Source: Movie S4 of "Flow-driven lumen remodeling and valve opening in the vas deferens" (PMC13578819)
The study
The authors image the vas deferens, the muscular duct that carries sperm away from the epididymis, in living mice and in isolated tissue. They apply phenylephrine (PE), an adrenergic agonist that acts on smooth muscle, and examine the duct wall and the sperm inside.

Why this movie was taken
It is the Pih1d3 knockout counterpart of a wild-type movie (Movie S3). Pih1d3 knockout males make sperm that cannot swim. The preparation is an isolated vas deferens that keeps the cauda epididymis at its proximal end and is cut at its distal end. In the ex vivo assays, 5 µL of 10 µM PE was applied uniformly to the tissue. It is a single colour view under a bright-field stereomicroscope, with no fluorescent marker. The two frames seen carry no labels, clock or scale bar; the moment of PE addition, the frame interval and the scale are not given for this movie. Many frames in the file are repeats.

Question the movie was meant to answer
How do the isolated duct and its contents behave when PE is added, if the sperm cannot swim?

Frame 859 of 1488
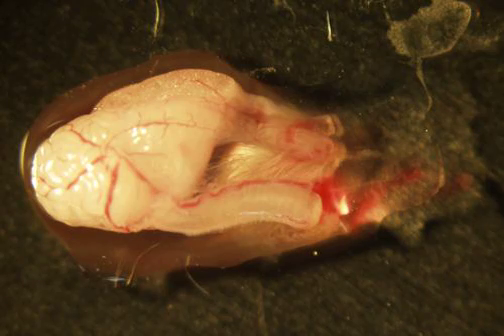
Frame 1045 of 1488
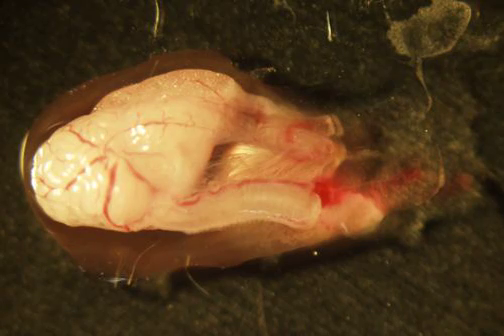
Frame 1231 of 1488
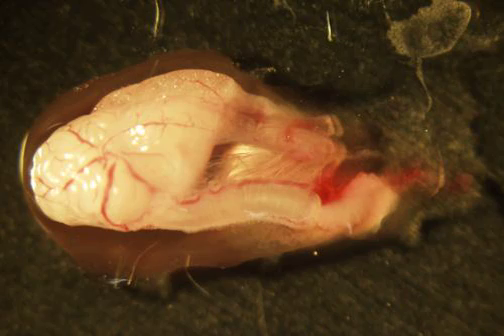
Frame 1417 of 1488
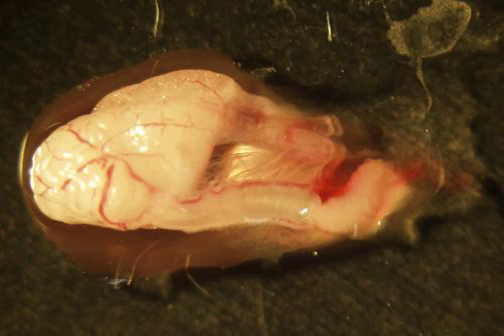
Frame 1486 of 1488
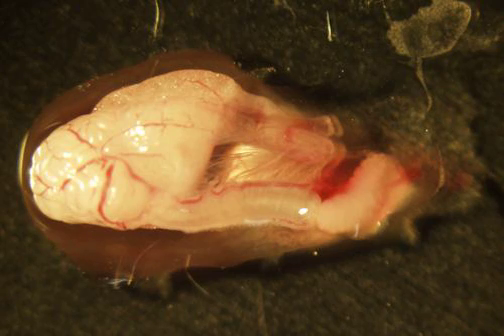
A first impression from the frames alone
The late mass looks too wide and too large to come from the duct lumen alone. Frames: the mass ends as a rope about as wide as the contracted duct and, by eye, covers an area that is a large fraction of the visible duct. Meanwhile the duct neither shortens nor thins, and the cauda does not visibly empty. Knowledge: the mouse vas has a thick muscular wall around a narrow lumen, so a paste squeezed from it should start as a thin thread. Inference: the mass is either a thin spread sheet, content fed from the cauda, a gel that swells in the drop, or everted inner wall or sheath. The reading of passive sperm expulsion in this movie depends on which is true.

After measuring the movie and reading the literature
Large extruded mass is probably ordinary sperm paste
In the one knockout movie of a cut mouse sperm duct, a thick cream mass grows at the cut end while material visibly moves out of the duct into it; its size alone does not rule out ordinary stored contents, although what it is made of and how thick it is were never measured.

When phenylephrine is dropped on this isolated knockout duct, it shortens, and later a cream mass grows from its cut end. The first reader asked whether that mass is too large to be lumen contents. The key tests, a side view, sperm counts, staining and cauda ligation, cannot be run on a movie, so what the mass is made of and how thick it is remain untested. All figures below concern one mass in one knockout movie.

The mass is real and large: 3.2k-4.3k px at the end depending on threshold, about 0.8 of the contracted duct's projected area at the main setting, and up to 47 px wide beside a duct of 38-45 px. The reader is right that the duct hardly changes while the mass grows. The earlier shortening is easy to miss. The mass does start as a small lobe of 13-15 px.

Size alone does not exclude lumen contents. The source describes an open, packed proximal lumen, and a yellow core spans about half of this duct before treatment (my reading). Such a lumen would cover the mass 14-20 px thick. A narrow lumen would cover it only 5-9 px thick, and a fully round rope would need another source, perhaps the attached cauda. The cauda shows no clear loss, but drift limits that test.

Motion inside the mass is informative. Streaks leave the duct mouth one after another, and patches moved outward in 18 of 18 measurements while the duct wall stayed still and synthetic shifts were recovered. Feeding from the mouth is therefore seen. Whether it is sufficient is not: a row-wise budget gave inflow below growth in 9 of 9 tests, while the 2D patches suggest about 0.8. Thickness is unknown and the first method is biased low, so spreading or some swelling may add to the growth. A simple everting sleeve is unlikely; a sliding tissue plug is not excluded.

The one wild-type ex vivo movie also shows efflux, as a diffuse cloud rather than a rope. Motility could explain the difference, but with one movie per genotype this is only a lead.

The source already reports outflow in both genotypes, citing this movie, without measuring it. Its main figures were not available; all three supplementary figures were viewed and none shows the effluent. Passive extrusion of paste remains the best explanation, at about 0.75.

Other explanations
1. Cauda as main source (sub-case of the above): substantial contributor about 0.4. For: steady growth with a static duct. Against: no clear cauda loss, though drift and depth could hide it.
2. Swelling or spreading as the main cause of growth: about 0.12. For: row-wise inflow was below growth in 9 of 9 tests, and dense optical flow gave positive divergence, though that method underestimates motion. Against: material enters at the mouth. Some spreading is likely in any case.
3. Everted mucosa, sheath or a pushed tissue plug: about 0.10. Against a simple everting sleeve: outer texture near the base moves outward, in 8 of 8 patches at x<=346, and no attached vessel or folds are evident. Tissue sliding out as a plug would also move outward, so it is not excluded.
4. Camera, focus or splice artefact: about 0.01. Duct control is still, no repeated kept frames, and the mass covers a fixed bright spot.
5. Blood or saline spread: about 0.02. The red plume is separate and earlier.

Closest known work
PMC13578819 (source, opened): nearest known; same preparation, same movie, reports outflow from wild-type and knockout cut ducts. What is left: the size, narrow start, internal outward motion and cohesive texture, measured here in one movie. PMC3749770 (opened in excerpts): review; coordinated contraction of the vas propels sperm, no effluent measured. PMC5815550 (abstract only): human epididymis and vas milked for fluid; no mass measured. PMC10601634 (abstract only): PIH1D3 loss and dynein arms, no effluent. Seven searches found no paper on cohesion of extruded immotile sperm; this search was limited.

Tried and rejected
My first flux estimate (0.15 px/frame taken downstream times neck width) mixed speed and width from different places; near the mouth speeds in a check were -0.05 to 0.12, so the claim of near closure is withdrawn. Row-wise control surface: 9 of 9 below growth, but biased low. Static-removed 2D tracking: rejected, because a synthetic 0.05 px/frame was read as 0.12-0.20. TVL1 flow: underestimates motion in weak texture. Colour identity: no separation. Vessel-based width at x=200: unstable. Cauda area: confounded by drift. Lower lane: contaminated by a fixed fibre. S3 area: 32k px against about 14k duct area, includes blood and thin cloud, so it says nothing about volume.

